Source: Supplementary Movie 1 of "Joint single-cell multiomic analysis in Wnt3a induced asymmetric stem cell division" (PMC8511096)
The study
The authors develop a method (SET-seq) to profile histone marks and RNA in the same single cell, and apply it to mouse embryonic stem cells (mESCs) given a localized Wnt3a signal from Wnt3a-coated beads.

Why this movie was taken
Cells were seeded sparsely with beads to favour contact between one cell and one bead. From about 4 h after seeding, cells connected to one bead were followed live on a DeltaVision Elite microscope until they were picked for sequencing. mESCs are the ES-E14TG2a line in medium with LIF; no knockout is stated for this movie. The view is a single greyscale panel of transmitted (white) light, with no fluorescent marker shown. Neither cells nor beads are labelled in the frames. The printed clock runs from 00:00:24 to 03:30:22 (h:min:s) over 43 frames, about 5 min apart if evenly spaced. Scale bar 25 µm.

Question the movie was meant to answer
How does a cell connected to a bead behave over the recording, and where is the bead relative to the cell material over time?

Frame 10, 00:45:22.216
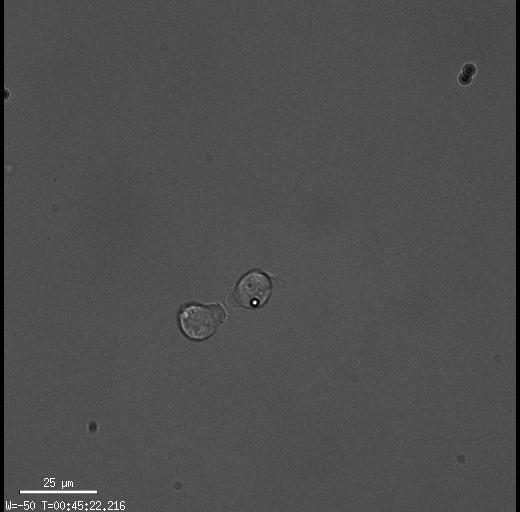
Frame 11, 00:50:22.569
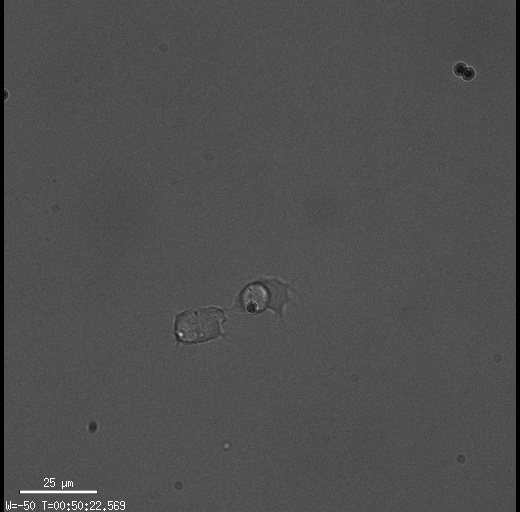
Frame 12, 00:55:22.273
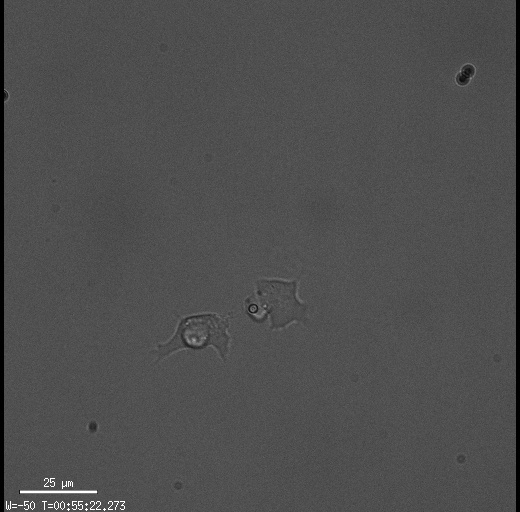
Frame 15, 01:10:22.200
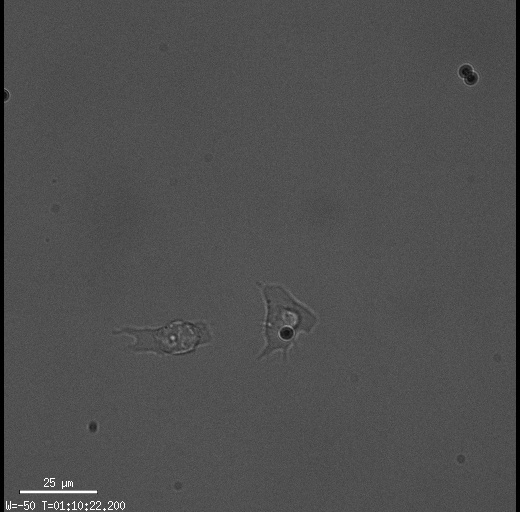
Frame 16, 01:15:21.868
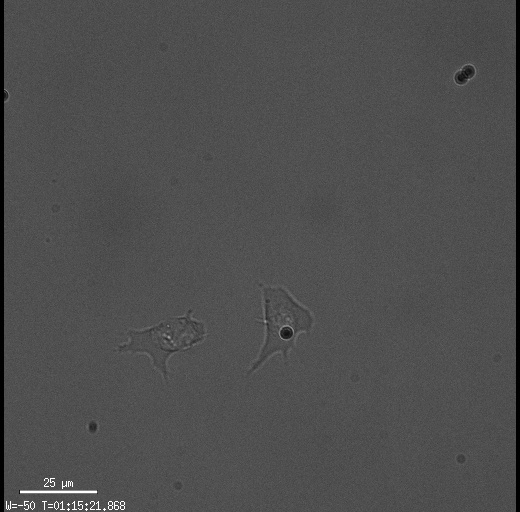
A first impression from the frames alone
The bead sits near the root of the intersister strand, then moves inward about 13 µm and stops. Frames: at 00:55 the bead is in the trailing lobe facing the sister, and at 01:00 it lies close to where the visible strand joins this daughter. It moves several micrometres per interval, with its largest step between 01:05 and 01:10, after the strand has gone. It is then almost stationary at 01:15. Its optics switch from bright-centred to dark across the same period. Inference: cortex pulled toward the bridge site may have held the bead there, and loss of the strand may have let retracting cortex or rear cytoplasm carry it inward. Dynein transport after uptake would also produce a perinuclear stop. The bead was already moving before the strand vanished, so release cannot explain the whole journey.

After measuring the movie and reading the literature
Bead shifts inward as one daughter cell spreads
In the one division filmed, a Wnt-coated bead starts near the thread joining the two daughter cells and ends beside the nucleus about 20 minutes later; at first it moves along with the cell, then makes one oblique jump after the thread is gone, and the cause cannot be told from this movie.

The cause cannot be settled here: one bead, one division, one focal plane every five minutes, and no inert bead, 3D, inhibitor or bridge cut.

The first reader saw a bead near the strand joining two daughter ES cells travel about 13 µm inward and stop, and suggested that the bridge held it and its loss let it go.

What is seen. The bead moves 13.4 µm net over frames 12-16 in a stable field. The strand is clear at frame 13 and, bar a stub, gone at 14. The bead lies 2-4 µm from the strand root in frames 12-14 but 4-6 µm away in 10-11. "Inward 13 µm" is a field distance; within the cell it goes from 0.93 to 0.50 of the radius, having become rearward as a lamella spread away from the sister. The 12-13 step is mostly shared with the cell. The largest step, 14-15, is oblique: mainly across the sister axis, but about half directed away from the strand root, with no net change in distance to the cell centre. It then pauses for three intervals and later drifts.

The bright-to-dark change is not focus drift, because free beads look constant, and from frame 15 the bead matches them. Similar switches occur at other times, so it marks neither uptake nor release.

Against my own reading: bead motion relative to the strand root is only 1.1-2.3 µm in the four intervals up to and across strand loss, then 4.6 µm in the next. That is what hold-and-release would give, and passive carriage alone does not explain the 7.3 µm cell-frame jump. Against hold-and-release: an equal field step occurred with the strand intact, and the jump is one interval late, when the cell also reshaped. I put passive carriage by a spreading, flattening cell at about 50%, receptor-driven centring at 25%, bridge release at 15% and transport after uptake at 8%; these are judgements.

The source paper neither discusses nor plots bead motion; Fig. 6c and S7a show end-point pairs, Figs 2 and 4 sequencing data. The nearest known result, PMC8177892, tracked Wnt3a beads on ES cells moving from the periphery to about half the radius within an hour, 3.08 µm2/min. If diffusive, that is roughly 4 µm per five minutes (inference), so most steps are ordinary; the 7.3 µm one is larger. What remains new is one post-division example. Interest is low.

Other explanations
1. Active receptor-dependent positioning on the membrane (PMC8177892): about 25%. For: same end position, about 0.5 radius. Against: the largest step has no net change in distance to the centre (0.0 +/- 1.0 µm). Untested: no inert bead or mutant.

2. Bridge hold, then release or rear retraction: about 15%. For: bead-root separation changes little across strand loss (-0.4 +/- 0.8 µm) while both move about 4 µm; bead motion relative to root is 1.1-2.3 µm in 4 of 4 intervals before or across loss, then 4.6 µm in the next. Against: an equal field step (4.2 µm) with the strand intact; a 4.4-5.7 µm separation in 10-11; the jump is delayed one interval. One event cannot separate this from coincidence with spreading.

3. Uptake then dynein transport: about 8%. For: ends beside the nucleus; published speed of 3 µm phagosomes, 2.3 µm/min, is sufficient. Against: no evidence of uptake; later drift; the optical switch reverses at other times.

4. Focus or stage artefact: under 2%.

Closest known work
NEAREST: PMC8177892 (opened). Same system: WT mouse ES cells with Wnt3a beads, bright field, n >= 38 cells per condition. Beads go from the periphery (0.7-1.0 radius) to about 0.5 radius within 1 h of cytoneme capture; median motion relative to cell centre 3.08 µm2/min; inactive beads and Lrp6 or beta-catenin knockouts stay further out. Same: periphery to about 0.5 radius. Left as new: one post-division example beside an intersister strand.

PMC2893098 (opened): centrioles sometimes move to the bridge and back, more mobile as daughters attach; analogy only.

PMC7594744 (opened at passages): sister ES cells stay joined by bridges; no bead tracking in the passages read.

PMC5299216 (opened): surface beads move rearward on fibroblast lamellipodia, about 47 nm/s.

PMC5719076 (opened): 3 µm phagosomes move persistently to the nucleus in macrophages.

PMC12660846 (opened at one passage): Wnt beads orient division; nothing on later bead position there.

PMC8449058 (not opened, abstract only): Wnt-bead protocol.

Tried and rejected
My own first reading that the largest step is "sideways, not away from the strand" was narrowed: it holds for the sister axis (2.1 along, 6.2 across) but not for the root-to-bead line (4.9 along, 4.2 across). Automatic segmentation: incomplete outlines in several of frames 8-16, replaced by hand outlines. Focus drift: rejected. Stage drift: rejected. Optical switch as evidence of uptake: rejected, it recurs elsewhere. Strand detection was checked against 60 blank paths per frame; it finds the strand in 8-13, and low residual scores in 14-16 (3.5-2.5, blank maximum 2.2) are probably the stub, so a very faint remaining thread at 14 is not fully excluded. Nucleus-centred frame: not attempted, outline not visible in most of frames 11-13.

